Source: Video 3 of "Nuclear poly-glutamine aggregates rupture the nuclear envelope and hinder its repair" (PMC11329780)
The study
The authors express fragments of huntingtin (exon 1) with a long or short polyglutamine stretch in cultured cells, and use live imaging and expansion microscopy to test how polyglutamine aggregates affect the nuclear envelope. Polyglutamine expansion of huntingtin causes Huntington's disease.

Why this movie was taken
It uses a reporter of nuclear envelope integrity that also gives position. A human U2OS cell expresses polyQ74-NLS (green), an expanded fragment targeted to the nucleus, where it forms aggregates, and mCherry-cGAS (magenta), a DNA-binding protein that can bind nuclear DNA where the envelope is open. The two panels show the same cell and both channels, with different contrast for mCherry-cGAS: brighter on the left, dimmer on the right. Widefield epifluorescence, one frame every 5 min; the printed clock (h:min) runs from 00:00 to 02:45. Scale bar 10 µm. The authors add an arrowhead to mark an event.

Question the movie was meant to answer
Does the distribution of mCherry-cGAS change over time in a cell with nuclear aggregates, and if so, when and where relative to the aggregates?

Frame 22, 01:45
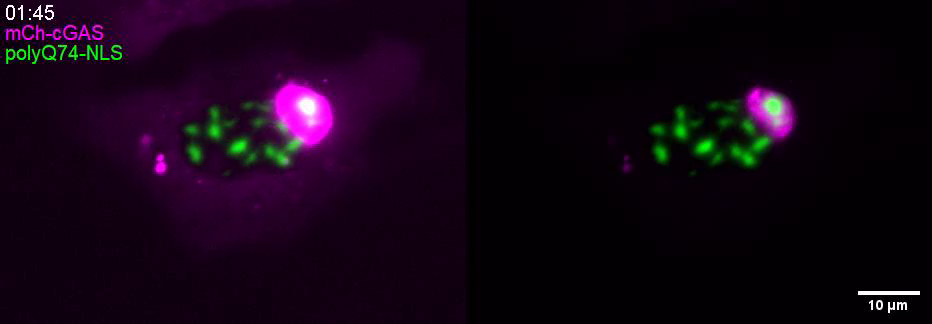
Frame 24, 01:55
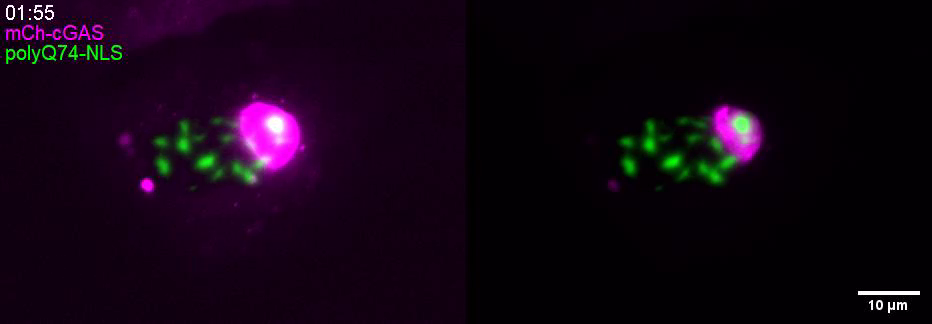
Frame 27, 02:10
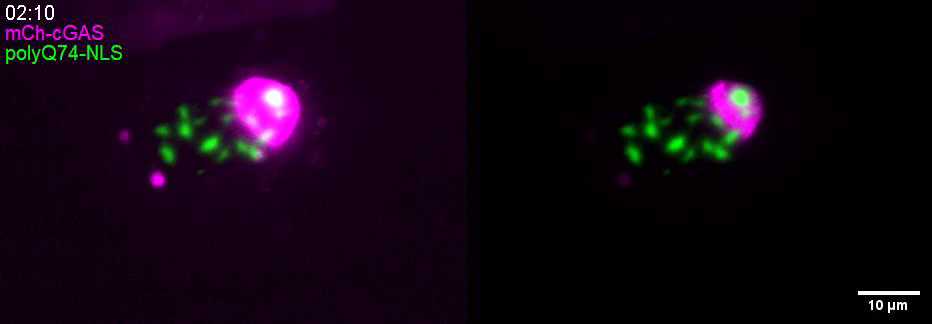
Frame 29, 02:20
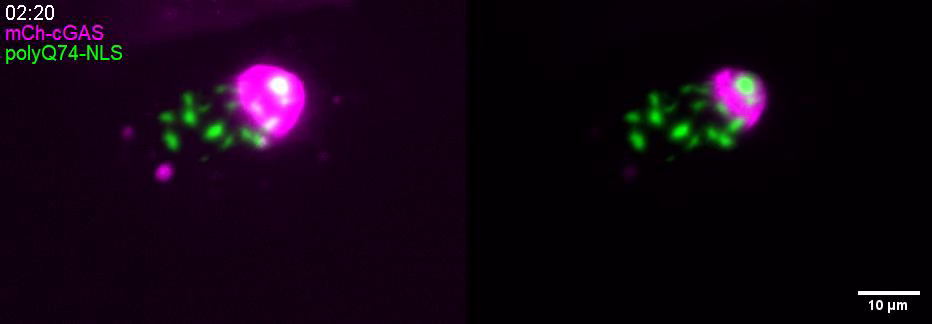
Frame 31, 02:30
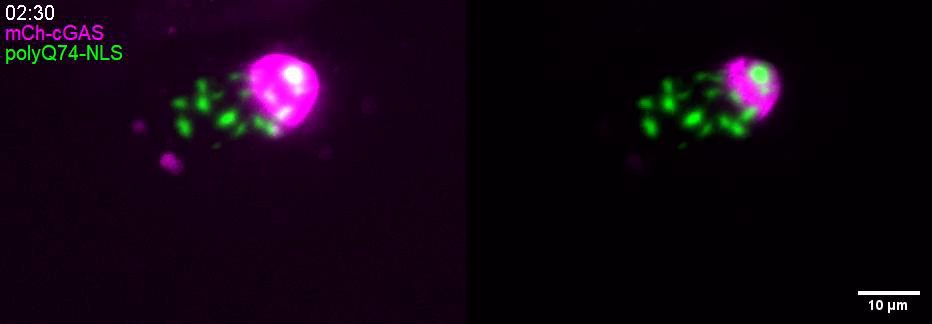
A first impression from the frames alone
A second, delayed cGAS site on another aggregate that stays nearly constant. Seen: a small cGAS spot appears about 10 min after the first focus, separated from the patch by a darker gap. It brightens until 01:50, then holds and travels with its aggregate to the end. Inference: this could be a second opening triggered by force redistribution after the first, or an accessible DNA site that captured cGAS diffusing inside from the first hole. Its plateau coincides with pool exhaustion, so it may be supply-limited rather than repaired. If it is an opening, rupture may come in cascades around multi-aggregate nuclei.

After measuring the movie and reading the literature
A second DNA-sensor spot on a neighbouring aggregate
In one cell, about ten minutes after the nuclear envelope opened at one huntingtin aggregate, the DNA sensor cGAS also collected in a small separate spot at one other aggregate, which resembles the multiple ruptures the authors already report in another cell.

What cannot be settled comes first: this is one spot in one cell, in a single widefield plane without a lamin or repair marker, so no test shows that the spot is an opening, or that the first opening caused it.

The spot itself is real. The nuclear envelope opens at 01:30 beside the largest polyQ aggregate and cytoplasmic cGAS floods in. After alignment on the green aggregates, a second site, at 1 of 13 other aggregates, has no signal before the rupture, is clear at 01:40 and triples by 01:50. It stays on the tip of a V-shaped aggregate to about 0.3 µm for over an hour. At onset it is 5.0 µm from the main patch, and the aggregate between is dark. At 24 places equally far from the patch, the same integrated measure gives at most 573 at 01:50, against 4,994 for the spot; at 01:40 it cannot separate the spot, and onset rests on local contrast.

Two parts of the description need correction. The gap shrinks to 1.5 µm because the patch expands. And only the peak is steady from 01:50: the integrated signal rises by about 70% to 02:30 with matched background, an amount made uncertain by late halo. Patch and spot both slow as the cytoplasm empties. Limited supply is sufficient; repair cannot be judged.

A second small opening is the best reading (about 62%). The spot appears ahead of a continuous front, and nuclear cGAS hardly moves in mouse fibroblasts. Against it, the spot lies 1.6-1.9 µm inside the projected edge, and the patch itself spreads widely inside the projected nucleus, so internal capture remains possible (about 25%).

The other movies lack cGAS. The paper states that cGAS accumulated around multiple distinct aggregates at different times in some cells, and Fig. S2B shows three sites in another cell, the first two labelled 10 min apart. Fig. 2B shows the present cell only to 01:35, with one rupture. Figs. 4 and 5 do not show a second site over time. This is therefore a further, unlabelled example of a reported behaviour.

The cascade idea has no support: one pair says nothing about cause, and in migrating U2OS cells multi-site ruptures fit independent events (PMC8928808). Timed pairs over many nuclei, with a 3D envelope marker, would be needed.

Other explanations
1. Internal capture of cGAS that entered at the first hole, about 25%. For: onset follows the first opening, and the patch spreads towards the spot. Against: the nearer aggregate and 11 others stayed dark at onset; slow nuclear cGAS (another cell type).
2. An out-of-plane arm of the patch or herniated chromatin reaching the V aggregate, about 9%. For: widefield. Against: discrete onset and fixed position. Not testable here.
3. A cytoplasmic punctum over the nucleus, about 3%. For: puncta exist nearby. Against: they move and fade; this spot keeps its place to 0.3 µm for 65 min.
4. Bleed-through, compression or halo, under 1%. Against: absent before rupture on the same aggregate, a local maximum, and far above the null from frame 22 (2,700 against at most 1,378).
Force redistribution or cascade: untested. One pair of events in one cell cannot separate it from independence; in migrating U2OS cells two- and three-site rupture frequencies fit independent events.

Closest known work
Nearest: PMC11329780 (source, opened): same system and marker, sequential cGAS at distinct aggregates. What is left as new is only that this cell also has one, with its timing and amount; no new kind of event.
PMC8928808 (passages opened): several ruptures per nucleus; two- and three-scar fractions fit P^2 and P^3. Differs: confined migration, fixed counts, no aggregates.
PMC9617480 (passages opened): cytoplasmic cGAS accumulates at laser ruptures; nuclear cGAS immobile. Differs: one induced site, mouse cells.
PMC13761373 (not opened; search abstract only): blebs lead to multiple ruptures.

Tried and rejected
Tried to separate repair from supply exhaustion. With a plain ring or fitted width the spot seemed to stop at 01:50 while the patch gained about 21% by 02:05. Rejected: with matched background the spot keeps rising, though late null values of up to 2,700 leave the amount uncertain, so neither result decides.
Gamma 0.75 gives a larger later rise (4,415 -> 8,855) and the same conclusion. Patch totals are affected by clipping in the dim panel from frame 22. The dim panel was too compressed for the spot.
An earlier draft gave +68% for the spot to frame 31; the correct figure is +71%.

